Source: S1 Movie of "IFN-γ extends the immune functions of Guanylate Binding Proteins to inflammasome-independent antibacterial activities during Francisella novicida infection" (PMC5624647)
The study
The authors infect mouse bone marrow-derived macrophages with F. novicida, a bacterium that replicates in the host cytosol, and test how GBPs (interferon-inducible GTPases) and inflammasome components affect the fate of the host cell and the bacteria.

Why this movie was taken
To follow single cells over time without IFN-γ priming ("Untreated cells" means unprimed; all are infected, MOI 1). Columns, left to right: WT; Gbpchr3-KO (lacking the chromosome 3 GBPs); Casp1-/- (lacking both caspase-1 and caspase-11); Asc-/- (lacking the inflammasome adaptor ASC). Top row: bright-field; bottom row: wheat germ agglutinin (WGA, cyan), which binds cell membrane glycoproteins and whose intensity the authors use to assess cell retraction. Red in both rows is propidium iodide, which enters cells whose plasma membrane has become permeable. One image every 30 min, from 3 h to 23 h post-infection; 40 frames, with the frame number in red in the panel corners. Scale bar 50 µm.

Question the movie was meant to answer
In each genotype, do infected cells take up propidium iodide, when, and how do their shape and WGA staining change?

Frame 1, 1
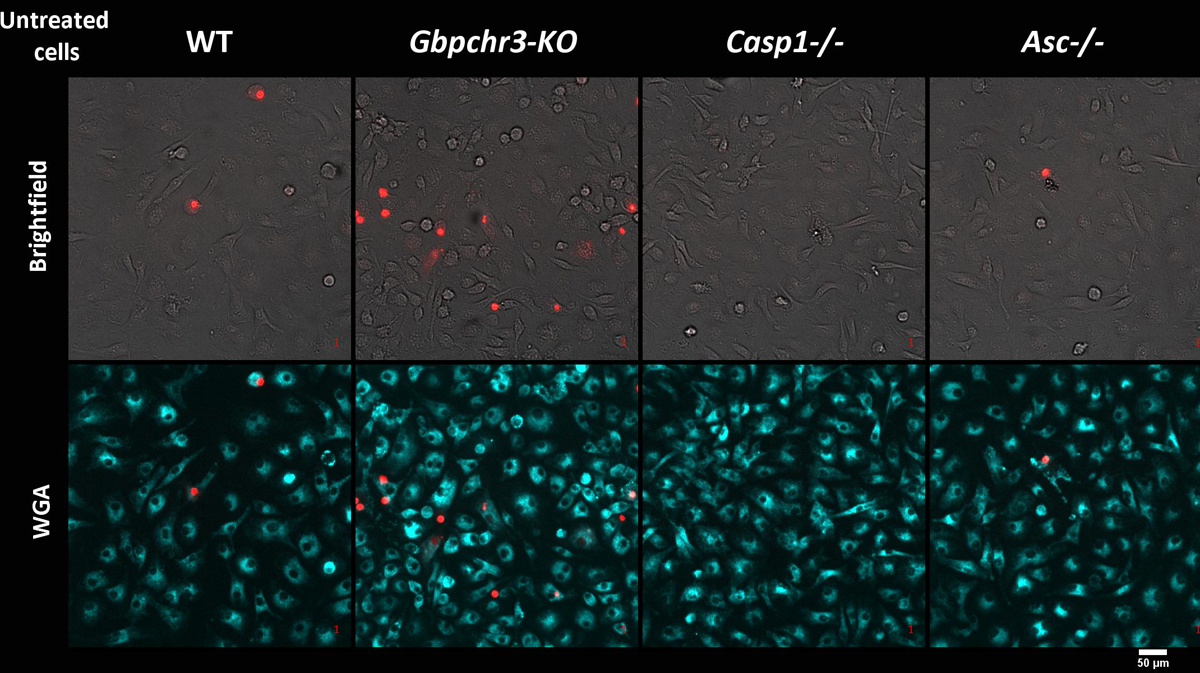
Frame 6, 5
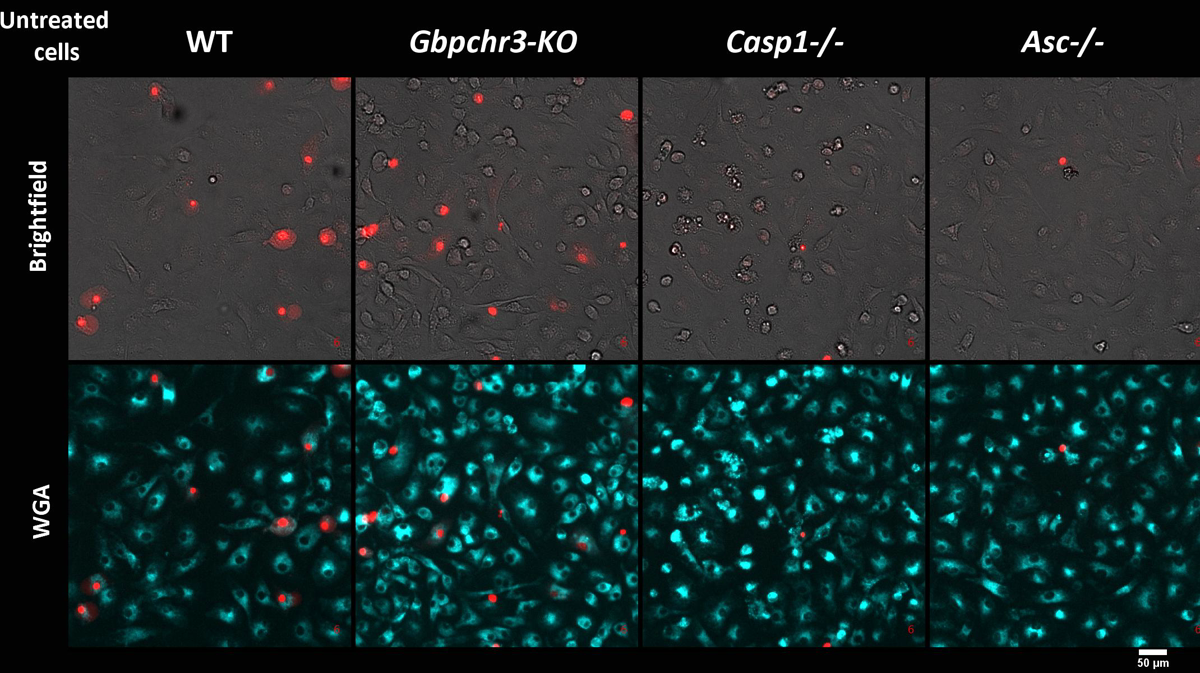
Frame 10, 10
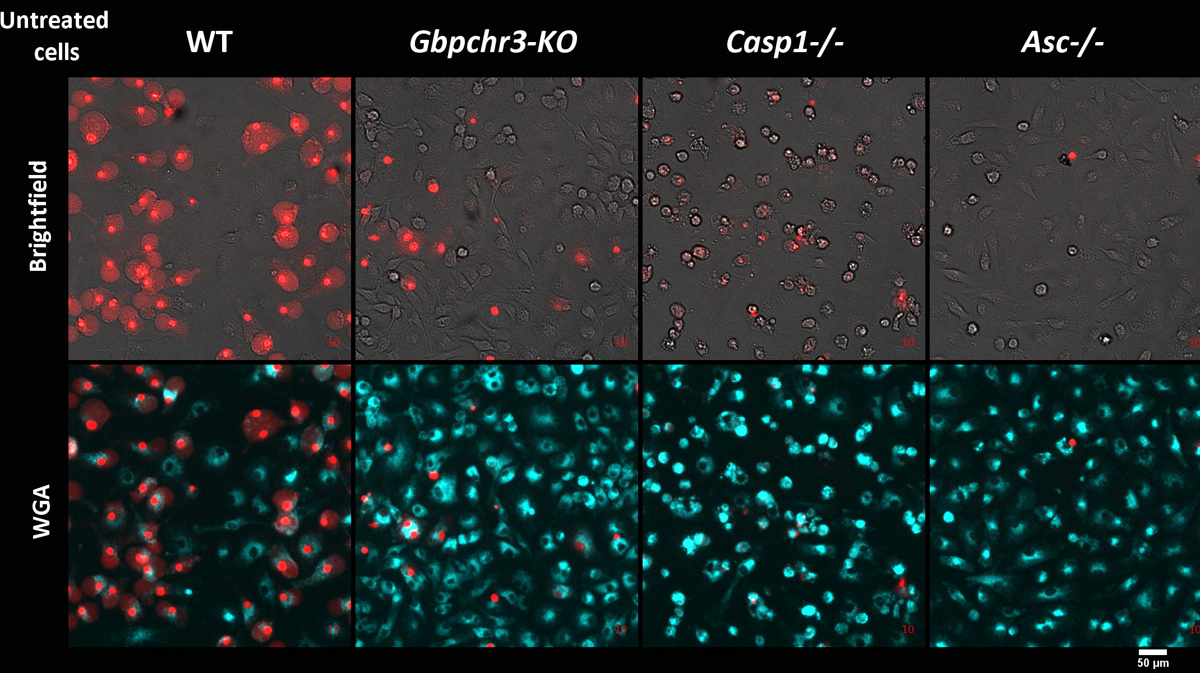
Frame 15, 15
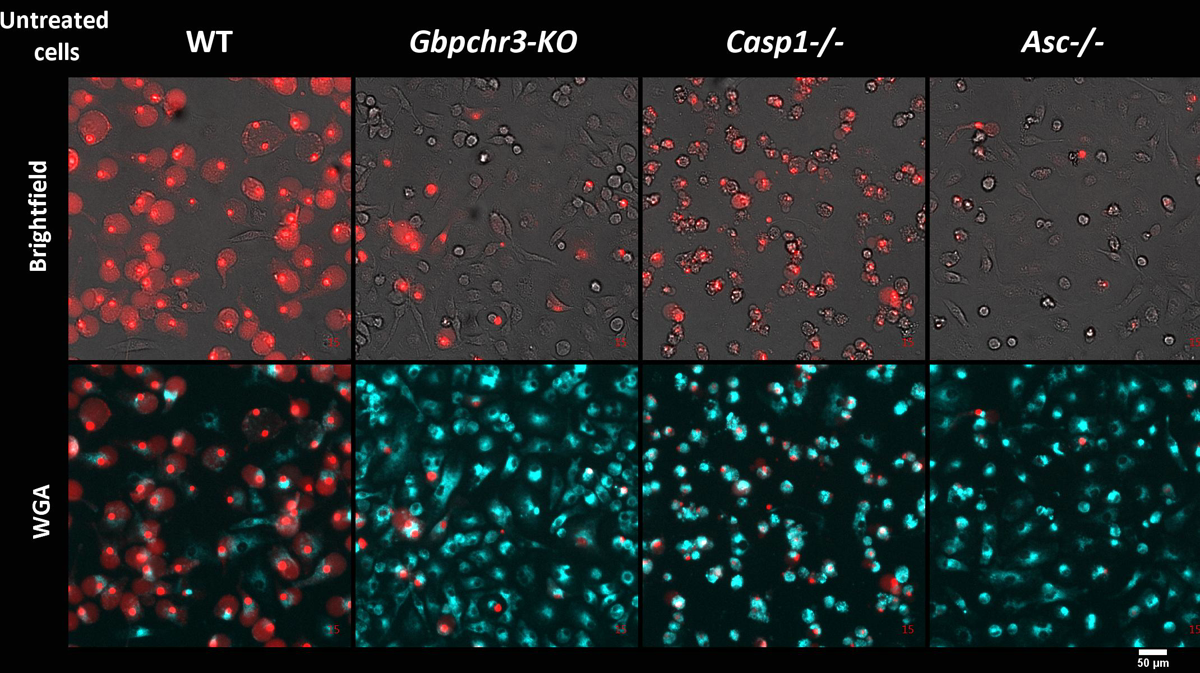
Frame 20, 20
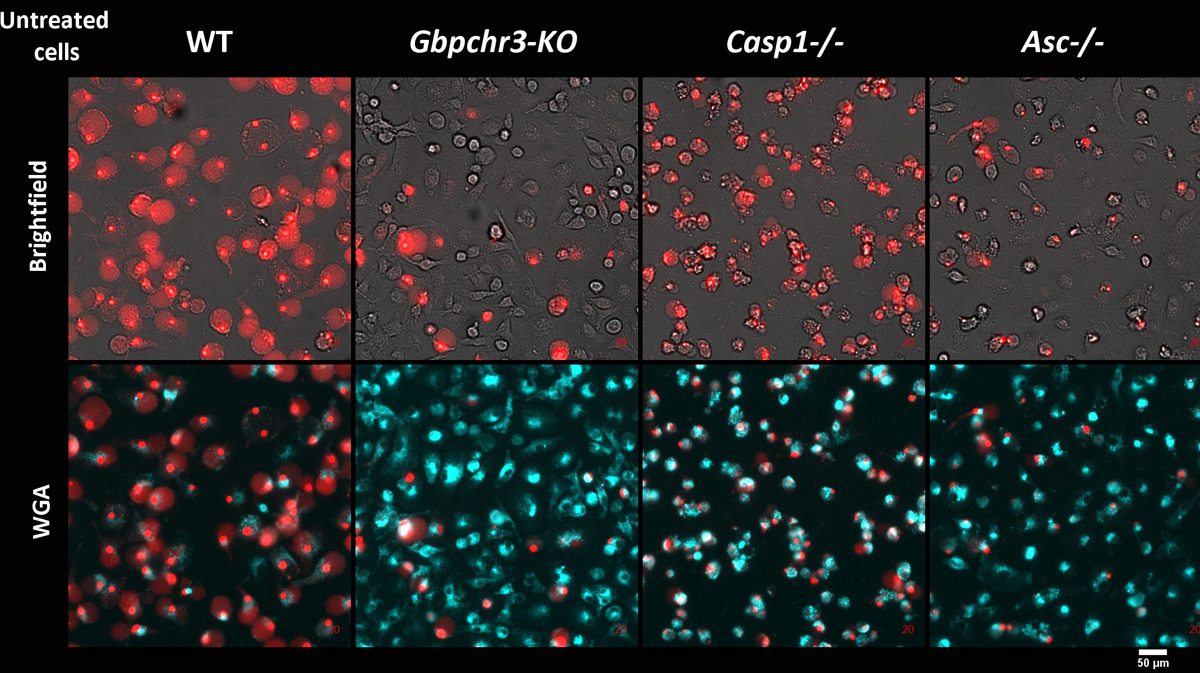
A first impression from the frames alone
Almost every Casp1-/- cell retracts before the culture shows much lysis, despite a nominal MOI of 1. Seen: retraction and WGA brightening spread from a few cells at about frame 4 to most of the culture by frame 10, while few cells yet have bright propidium nuclei. WT cells also become nearly all permeable by about frame 15. Established: if bacteria were taken up randomly at a true mean of one per cell, roughly a third of cells would receive none. Inference: in Casp1-/- there has been little visible lysis to release bacteria, so reinfection from lysed neighbours is a weak explanation for the near-complete first wave. Possible explanations are an effective MOI well above 1, continued uptake of extracellular bacteria growing in the medium, transfer between touching live cells, or bystander killing by a soluble signal such as TNF.

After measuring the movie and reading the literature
Macrophages shrink before leaking; stated dose doubtful
In one field, most infected macrophages lacking caspase-1 and caspase-11 rounded up before their membranes leaked, as the paper's account of apoptosis predicts; the puzzle that one bacterium per cell killed them all may rest on a doubtful dose label, because the paper gives ten per cell for the data it ties to this movie.

Untested first: no bacteria are visible, so infected and bystander cells cannot be told apart, and cause is inferred.

What is seen: in one Casp1-/- field, spread macrophages become round and WGA-bright in a fairly synchronous wave. Round cells number 20 of 94 at frame 1, 39 of 96 at frame 6, 61 of 81 at frame 8 and 63 of 73 at frame 10. Cells with any PI number 1, 0, 10 and 22; bright PI at frame 10 is 5 of 73. WGA-covered area, without a classifier, falls over the same frames. 'Almost every' is generous: at frame 10 about 80-86% have rounded, after allowing for about four flat cells scored round. By frame 14 PI is in 54 of 74, so the early-lysis-free window is frames 6-10. S2 shows the same order less cleanly (any PI 25 of 73 at frame 10). Asc-/- stays mostly spread (19 of 81 and 12 of 67 round at frame 10).

The retraction is already in the paper, as ASC/caspase-8 apoptosis. That apoptotic cells shrink before they leak is established knowledge.

The remaining question is why so many cells died at MOI 1. The premise is doubtful. The movie legend says MOI 1, but counts the paper takes from these movies go with a figure labelled MOI 10. PI half-times in the movie are no slower than the MOI-10 curves, and an earlier paper from the lab saw no WT death before 8 h at MOI 10. Two results count against a simple mislabel. At 12 h bright PI is in 50 of 64 Casp1-/- cells here, against about 43% plotted. And at MOI 10 only 60-67% of cells of other genotypes had ruptured phagosomes at about 2 h. I cannot say which legend is wrong.

The reader was right that lysis-driven reinfection explains the first wave poorly. Extracellular growth is disfavoured by gentamicin. Contact spread as the main route is disfavoured by the absence of clustering, but the test would miss a minority contribution (power 0.35) and ignores cell movement. A soluble signal would have to depend on ASC; TNF levels were equal between genotypes, though infected supernatant did raise speck numbers. Live-cell transfer is a published kind of event for Francisella.

What is new is small: a timing order and a legend conflict. Fluorescent bacteria scored in each cell before it retracts would decide the rest.

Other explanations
1) Truly MOI 1, most cells recruited secondarily: about 15%. For: the legend; the mismatch with Fig 2E. Against: timing no slower than MOI 10. MOI-1 CFU at 2 h are about 1-5e4/ml, well under one per cell if 2.5e5 cells were lysed in about 1 ml (volume assumed).
2) Growth and uptake of extracellular bacteria: about 5%. Methods: washed at 60 min, 10 µg/ml gentamicin; not restated for the movie.
3) Transfer between touching live cells as a minority add-on: about 15%. Published for Francisella at 10-20% per 6 h. My test found no clustering of round cells at f5-9 (excess -0.02 to +0.07, p 0.10-0.82), with simulated power 1.0 for all-contact, 0.72 for half and 0.35 for quarter. It ignores cell movement and was simulated only at f6, so it disfavours only contact as the main route. S2 gave one borderline frame (f8 +0.07, p 0.06) and several negative ones.
4) Soluble bystander killing: about 8%. TNF was similar in WT, ASC-KO and Casp1-KO, and Asc-/- rounds late. Against my dismissal: infected-cell supernatant did raise ASC speck numbers in infected cells. A soluble killer is not excluded if it needs ASC.
5) Reinfection from lysed neighbours: weak for the first wave, since any PI is 0 of 96 when 39 of 96 are round. Live release without PI is not excluded.
6) Imaging toxicity: under 3%. Uninfected cells stay near 10% PI or lower in S3A; PI does not measure retraction, and no uninfected cells are shown in the movie.
3 and 4 can add to the main explanation, so figures overlap.

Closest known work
PMC5624647 (source, opened) is nearest: the same retraction, called apoptosis. Left as new: only the frame-by-frame order (round without PI in 51 of 81 at f8) and the legend conflict; neither is a new biological claim.
PMC3633939 (opened): same lab and genotypes, MOI 10. ASC specks by 4 h in Casp1-KO; equal entry, escape and TNF; no WT death before 8 h. Agrees with an early direct wave; does not score retraction or the fraction dying.
PMC4786427 (opened): live-cell transfer of F. tularensis between macrophages, 10-20% per 6 h; different strain, dose and times. Makes the transfer rival a known kind, untested here.
PMC2912274 (opened): F. novicida cytotoxicity at much higher MOI in J774 cells and BMDMs; different question.
PMC6499538 (abstract only): follow-up on transfer.
Pierini 2012 (ref 35), on caspase-8 apoptosis in these cells, is cited by the source; not found or opened.

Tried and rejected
Threshold 13 for roundness: rejected, because elongated cells gave 0.37-0.39 at frame 1. Bright-WGA blob counts: rejected, clumps and blebs merge. WGA peaks per frame instead of tracking: kept, but individual fates and the lag from retraction to PI were not measured. Clustering: negative, underpowered for minority spread. Matching the movie to MOI-10 data: half-times agree or are earlier, but the 12 h PI fraction does not match (a check against). Searches for secondary spread or bystander death in this system found no direct test.

